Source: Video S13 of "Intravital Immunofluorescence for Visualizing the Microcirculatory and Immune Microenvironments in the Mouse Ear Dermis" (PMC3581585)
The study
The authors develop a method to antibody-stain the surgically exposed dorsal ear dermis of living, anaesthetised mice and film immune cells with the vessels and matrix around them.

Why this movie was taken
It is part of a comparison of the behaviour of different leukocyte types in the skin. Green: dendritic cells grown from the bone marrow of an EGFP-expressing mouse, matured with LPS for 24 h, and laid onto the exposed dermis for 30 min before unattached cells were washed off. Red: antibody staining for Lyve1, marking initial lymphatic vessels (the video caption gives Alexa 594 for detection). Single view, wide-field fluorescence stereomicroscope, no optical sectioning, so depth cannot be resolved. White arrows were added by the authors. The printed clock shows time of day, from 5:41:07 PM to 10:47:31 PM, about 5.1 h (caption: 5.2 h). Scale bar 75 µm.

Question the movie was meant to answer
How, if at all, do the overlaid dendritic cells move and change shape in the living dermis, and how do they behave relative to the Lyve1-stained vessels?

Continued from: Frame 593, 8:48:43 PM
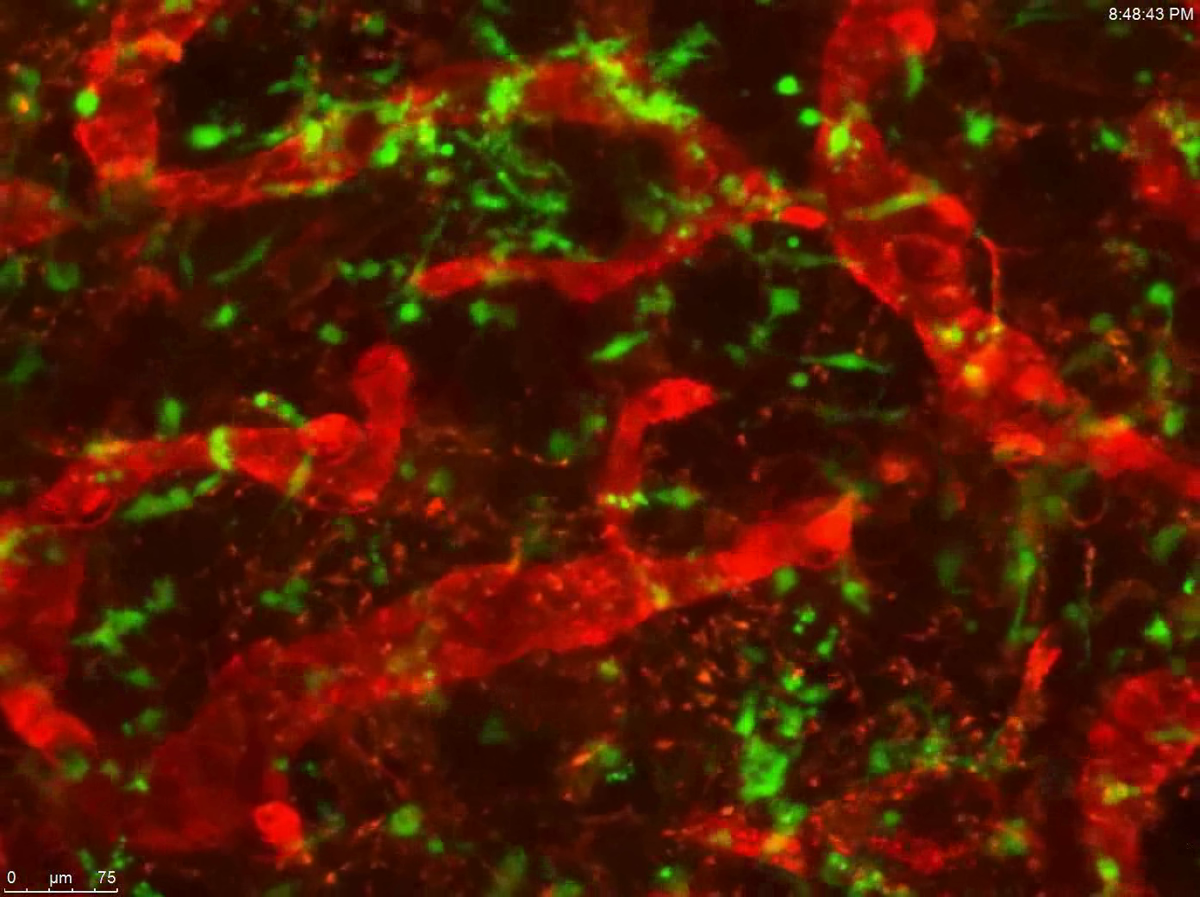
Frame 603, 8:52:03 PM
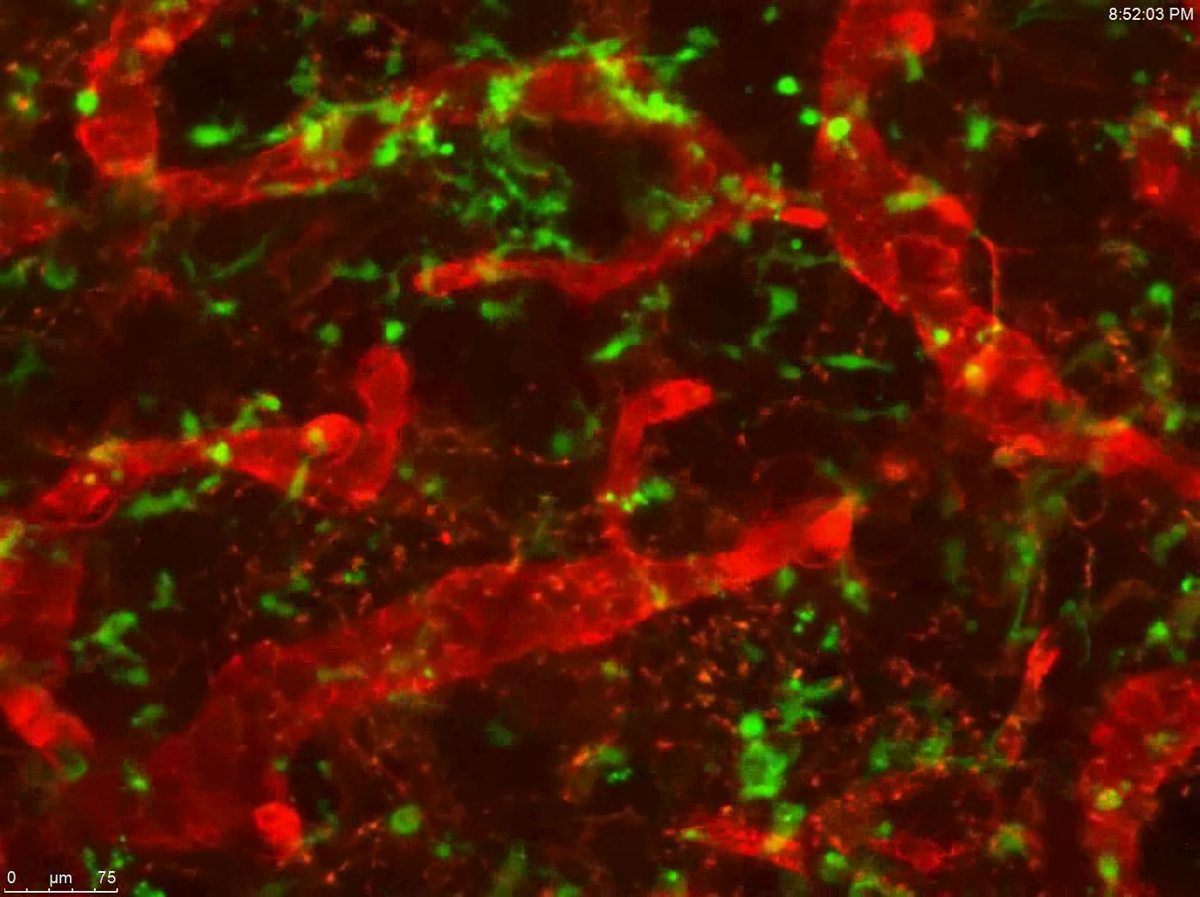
Dendritic cells are now contracting on and around the lymphatics, and two make short journeys to the left one. From 8:49 PM a cell stretches from the matrix onto the bulge of the left lymphatic, overlies it within about 2 min and stays there as a dim, compact spot. A rounded cell lying in the matrix just off the narrow branch's tip crawls about 15 µm, near 5 µm/min, to the outer edge of the left lymphatic's cap. This is amoeboid speed. A local chemokine cue could guide both, but two short paths cannot separate that from chance, and the dimming does not show entry.

On the left lymphatic's shaft, the band across the tube holds until about 8:50 PM, then gathers into a compact spot 10–15 µm across. Cortical contraction explains this well; part of the cell passing through the wall or out of focus would look similar.

On the upper right vessel, a spindle loses about a third of its length from one end, like a retracting tail, while a neighbour rounds up. The crawler keeps its place on the same vessel's wall. Beside the curved capillary's neck, the cell shortens toward the beaded signal on the wall, still without visible entry.

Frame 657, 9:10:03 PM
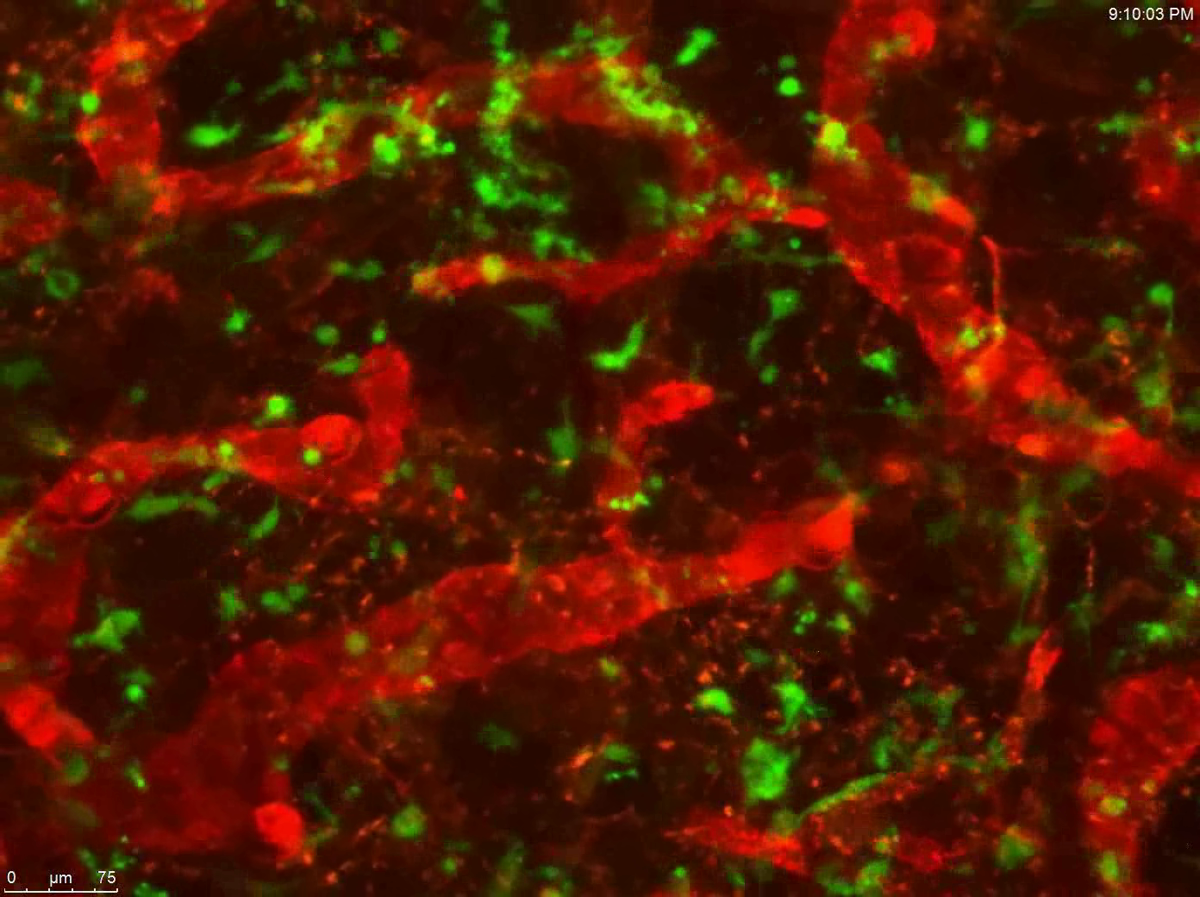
The dendritic cells keep testing the lymphatics and letting go, while many in the matrix contract. The bulge of the left lymphatic shows this best: EGFP signal shifts over it, emerges at the outer side by 8:57 PM, returns, appears at the far edge at 9:00 PM, is outside again at 9:04 PM, and recrosses to the far edge by 9:09 PM. One or more cells are moving back and forth across the vessel within minutes, which fits crawling over or beneath the wall better than capture in the lumen.

The cell that had crawled to the cap moves round its outside beside a neighbour; by about 9:04 PM a round cell, perhaps the same one, touches the cap again and flattens there. Below the bulge, a spindle crawls off the vessel margin into the matrix, roughly 35 µm at about 2 µm/min. Nearness to a vessel does not hold these cells, whatever chemokine is present.

Other contacts last. The crawler stays on the large vessel's wall, a rounded body stays over the narrow branch, and beside the curved capillary's neck the outside cell body shrinks away, leaving beads across the wall. Squeezing through, flattening or fragmentation would fit that last change.

Beneath the upper branch, the fine network of processes condenses into thick bodies, probably by actomyosin retraction. In the lower tissue, the lobed cluster divides into separate bodies, supporting several cells in contact.

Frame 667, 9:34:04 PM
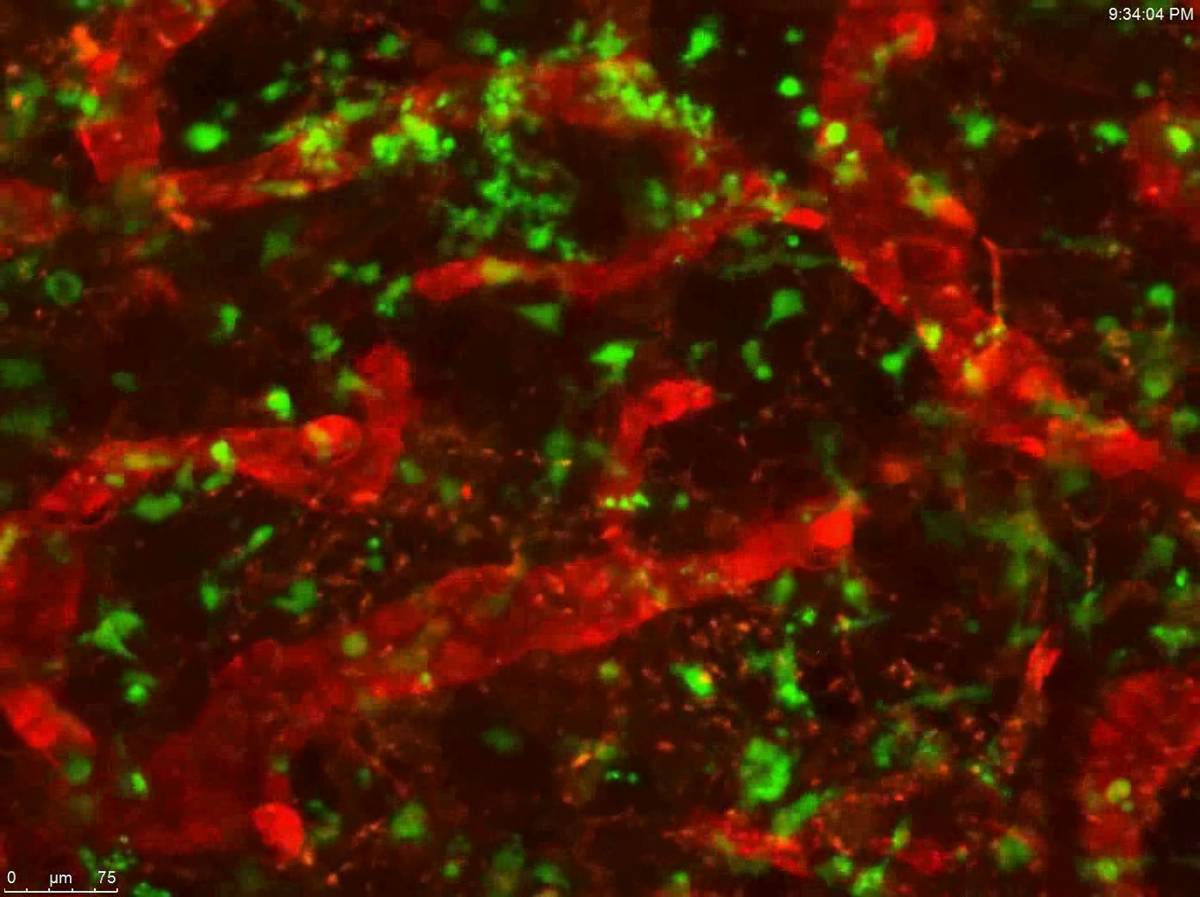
Dendritic cells move both onto and off lymphatic walls in the few minutes recorded here. The clock jumps from 9:10 to 9:31 PM, so changes across that gap cannot be followed. Afterwards, the multilobed body outside the left lymphatic's bulge parts: over about 2 min one portion stretches to the vessel and ends as dimmer signal over the bulge, roughly 25 µm away (about 10 µm/min), while the rest rounds up outside. Two touching cells separating would explain this; a shed fragment is also possible. Dimming fits passage beneath or through the endothelium, but depth is unresolved.

The crawler, or a cell in its place after the gap, goes the other way. On the large vessel it elongates at about 9:33 PM and moves from the wall toward the margin, where a matrix cell is reaching toward the same spot. Long residence on the wall thus need not end in entry.

Across the gap, signal leaves the narrow branch's tip, beyond which a two-lobed body lies in the matrix, while the body on its shaft spreads lengthwise. At the curved capillary's neck, the beads barely move, which favours fragments or stalled processes over active entry. Beneath the upper branch, the condensed bodies reopen into a network that ends beaded; blebbing or fragmentation could explain the beads.

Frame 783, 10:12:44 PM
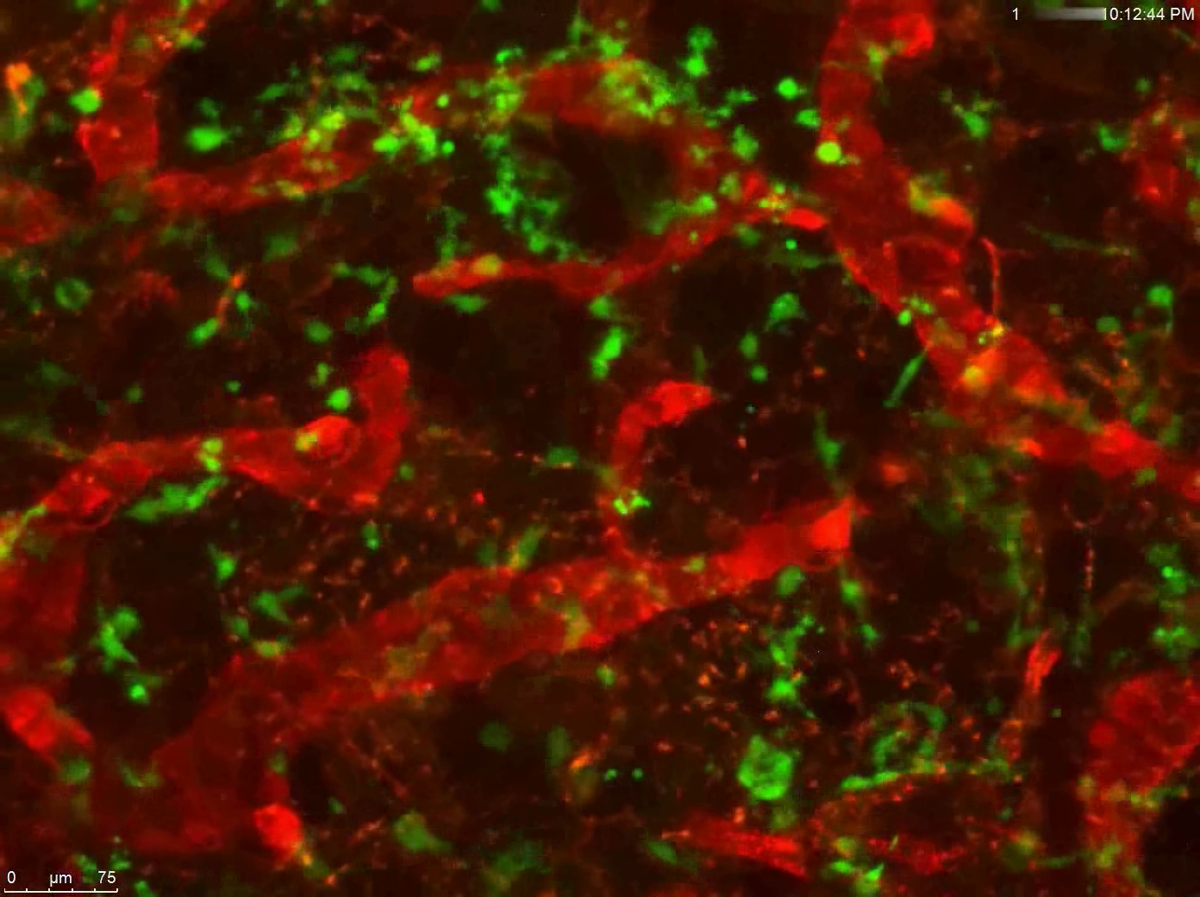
Dendritic cells keep engaging the lymphatics, with entry plausible but unproven. At the arrowed margin of the large vessel, the cell on the wall comes off it by 9:38 PM and touches a spindle-shaped matrix cell. The two separate by 9:43 PM, and one, probably the same cell, rounds up at the margin just above. From about 9:50 PM it puts lobes and fine processes over the wall, becoming arched by 9:59 PM and ending as small connected bodies across the margin. The straight rod about 40 µm long is the other cell, stretched in the matrix with one end at the vessel. Arrest followed by a marked change of shape would fit squeezing into the wall, but also spreading on it or fragmenting.

At the left lymphatic, cells shuttle over the bulge. Signal wanders across and beyond it, leaves into the matrix by 9:50 PM, and cells return from the outer side by 10:00 PM. Crawling over or beneath the wall fits; no downstream transport is evident. Another cell beside the cap becomes round by 10:00 PM and remains in the notch between cap and bulge, suggesting firmer adhesion.

Beyond the narrow branch's tip, the lobed body lengthens into a bent strand. At the curved capillary's neck, the beads finally form a lobed patch, making inert fragments less likely.

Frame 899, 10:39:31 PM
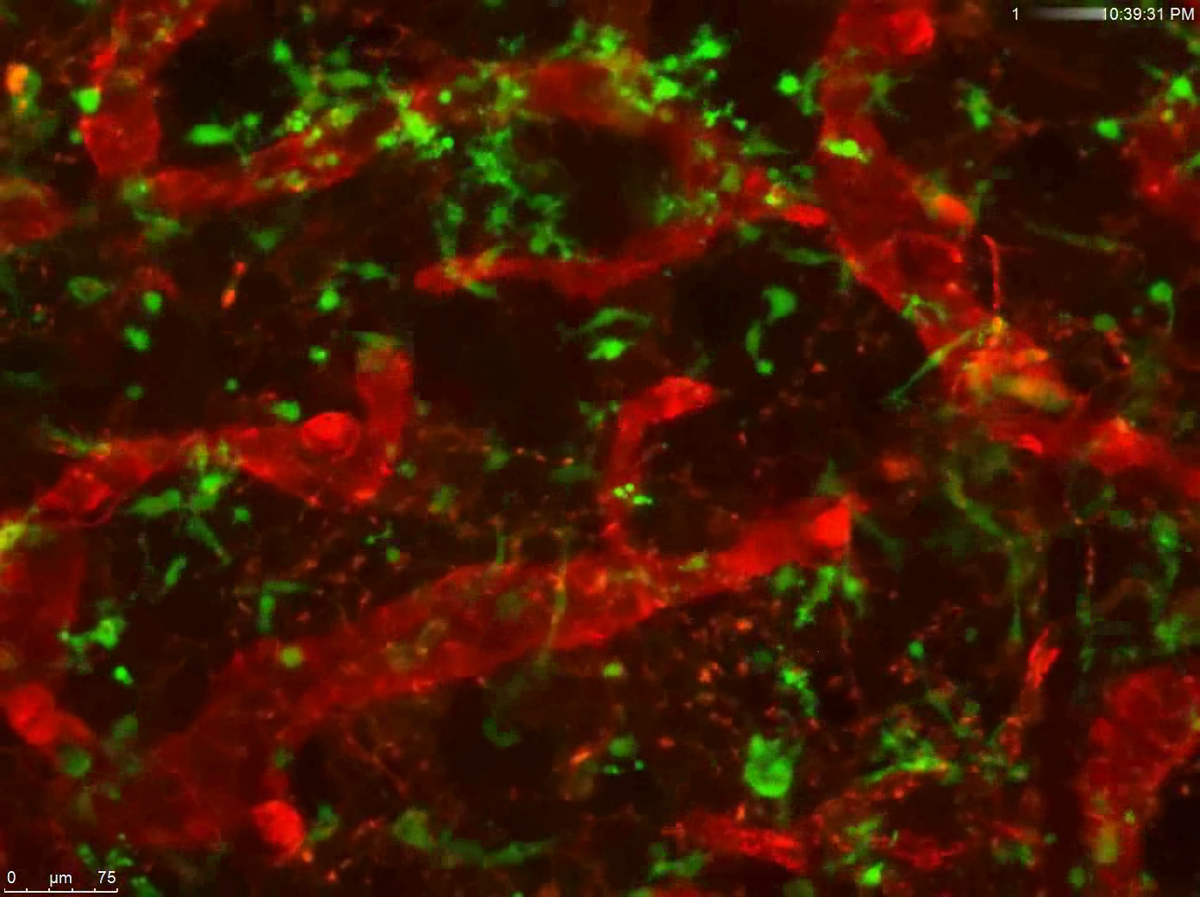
Dendritic cells are still trading positions on and off the lymphatics, and the left vessel argues against lasting entry. A body leaves the bulge for its outer margin by 10:14 PM, goes back over it at 10:18 PM, reaches the far edge at 10:21 PM, and is outside again before 10:23 PM. Signal then recrosses, lies beyond the bulge from about 10:25 to 10:33 PM, and returns to the outer side by 10:37 PM. If this is one cell, it crosses the vessel several times along the same route, as if crawling over or beneath the wall. The clock is compressed around 10:22 PM, so those crossings cannot be timed.

The round cell in the notch shifts about 15 µm away, so its adhesion was not firm. Signal overlaps the cap, clears by 10:33 PM and returns; spots further down the shaft could be a cell passing along the vessel, but continuity is unclear.

At the large vessel, the formerly arrowed cell remains as a lobed, beaded body across the margin. Separately, its neighbour, the rod, extends from the matrix onto the wall, growing from about 40 to 75 µm, probably by protrusion along the endothelium. Below the bulge and upper branch, compact bodies reopen into branched forms, consistent with renewed actin-driven protrusion. The curved-capillary patch resolves into beads again, so fragments remain possible.

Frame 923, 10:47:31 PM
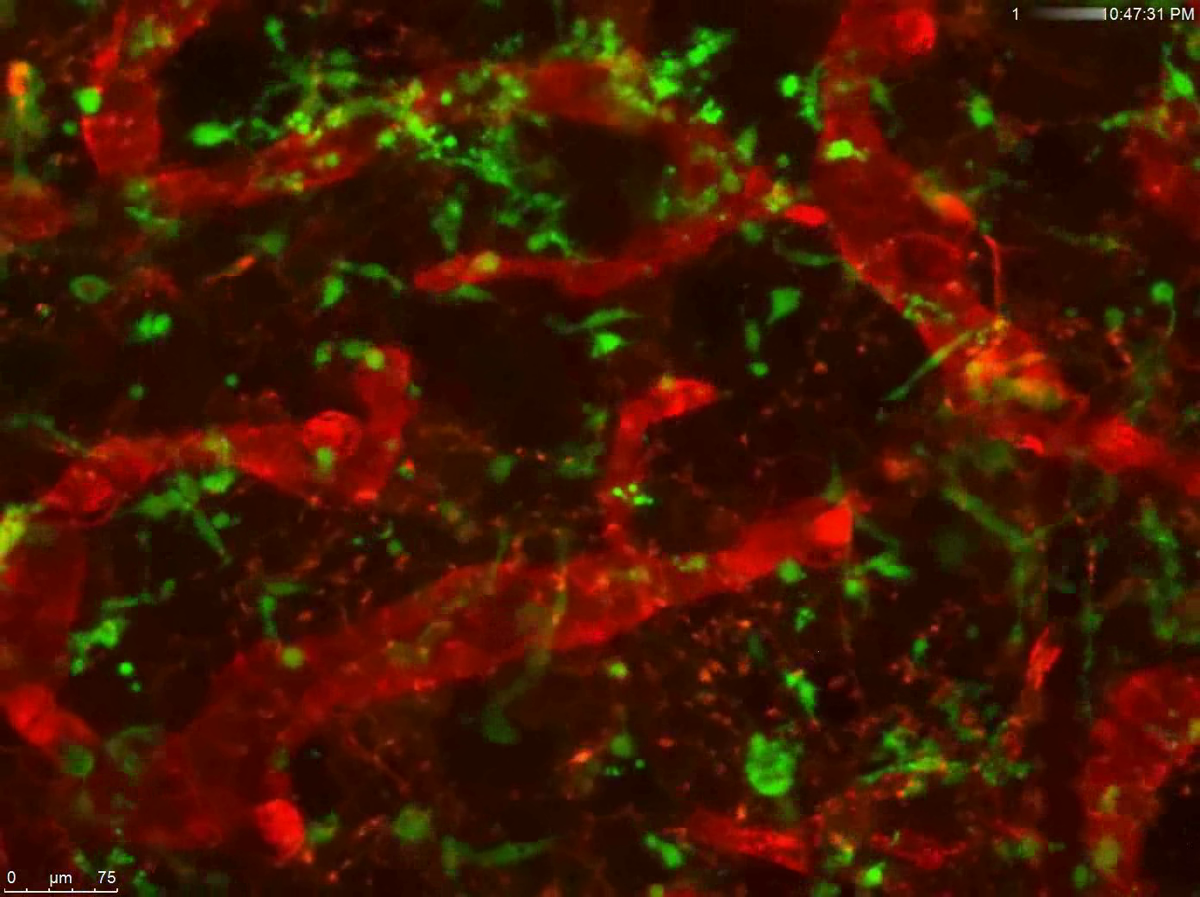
A dendritic cell makes one of the quickest moves across a lymphatic just as the recording ends. The compact cell at the outer margin of the left vessel's bulge holds until about 10:43 PM, stretches to the wall, overlies the bulge by 10:45 PM and by 10:47 PM lies at its far edge, brighter again. It covers about 48 µm in little more than 3 min, near 14 µm/min, dimming only while over the bulge. This repeats the route taken earlier and fits amoeboid crawling over or beneath the vessel; passing through it cannot be excluded, and entry is unproven.

On the cap, diffuse signal gathers into compact bodies that line up with a neighbour just outside, and a strip across the narrow branch condenses to a spot on its wall; both suggest contraction. Two matrix cells nearby come into contact by 10:43 PM. The curved-capillary beads do not change, favouring fragments or a stalled cell, and the long strand on the large vessel stays anchored.

Over five hours, the cells clearly probe, contract and crawl, but the movie shows reversible vessel contact rather than demonstrated drainage.

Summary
Initial lymphatics are blind-ended drains in the dermis. In other work, mature dendritic cells crawl to them by actomyosin-driven amoeboid movement, guided by CCR7 and CCL21. Here, LPS-matured dendritic cells began mostly compact and unevenly spread (5:41 PM). By 6:25 PM many had become branched or spindle-shaped, probably gripping matrix fibres, while staying largely in place. A minority travelled in bursts. The arrowed cell crawled about 50 µm across its vessel around 5:59 PM. Another crossed the left lymphatic's bulge, slid about 60 µm along the vessel (6:25–6:35 PM), then probably recrossed the tube and left. A cell that had rounded up reached the large vessel by 7:50 PM; a cell stayed on that wall until about 9:35 PM, with one recording gap, then came off. EGFP signal came to blind tips by 8:22 PM, and most of it had left by 8:48 PM. From 8:50 PM to the end, cells repeatedly crossed the left bulge. Shape change was reversible, and most cells moved little. The lymphatics kept their form, and the dense group at the upper branch largely remained.

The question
The movie answers this partly. It clearly shows that the dendritic cells change shape: compare 5:41 with 6:25 and 7:54 PM, then 9:10 PM for contraction. Movement is uneven, with most cells anchored and a few crawling at roughly 2–15 µm/min in bursts. These speeds come from stretches where the clock runs evenly; near 5:59, 6:17, 7:28 and 10:22 PM it advances seconds while the cells change as much as in 40 s elsewhere. In the study's companion movie, overlaid macrophages stay nearly fixed, so this motion is not simply jostling of the tissue. Toward vessels, cells approach, rest on, cross and leave Lyve1-positive walls (5:59, 7:04, 7:50 to 9:36, and 10:14 to 10:47 PM), without obvious collective attraction. Entry and transport are not demonstrated, because depth is unresolved and focus changes can hide cells.

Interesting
1. Cells cross the left lymphatic from one margin to the other, often at the bulge, and come out into the matrix (6:15–6:25, about 7:04, and from 8:50 PM). I am confident of the crossings, less of cell identity. Crawling over or beneath the vessel is the simplest reading, but passing through the lumen is possible. Confocal stacks with a lumen tracer would decide.

2. Blind tips and walls held cells for minutes to over an hour and then lost most of them. The stain itself might contribute: in other work, dendritic cells dock to Lyve1 through surface hyaluronan, and blocking this binding impairs transmigration (PMC8008951). Whether the antibody used here blocks it is unknown, so confidence is low. Repeating the film with a vessel label that does not bind Lyve1, and with CCR7-deficient cells, would test docking and guidance.

3. Some cells round up, then crawl or re-extend (6:42–7:54 PM). Contraction may be a switch from anchoring to travel. I am moderately confident of the sequence in the crawler, but not of the cause. Myosin or ROCK inhibition with single-cell tracking would test it.

4. Punctate Lyve1-antibody signal lies in the matrix outside the vessels throughout, especially in the lower tissue. It could come from Lyve1-positive macrophages, vessel fragments or antibody deposits. An isotype control and co-staining for macrophage markers and podoplanin would identify it.

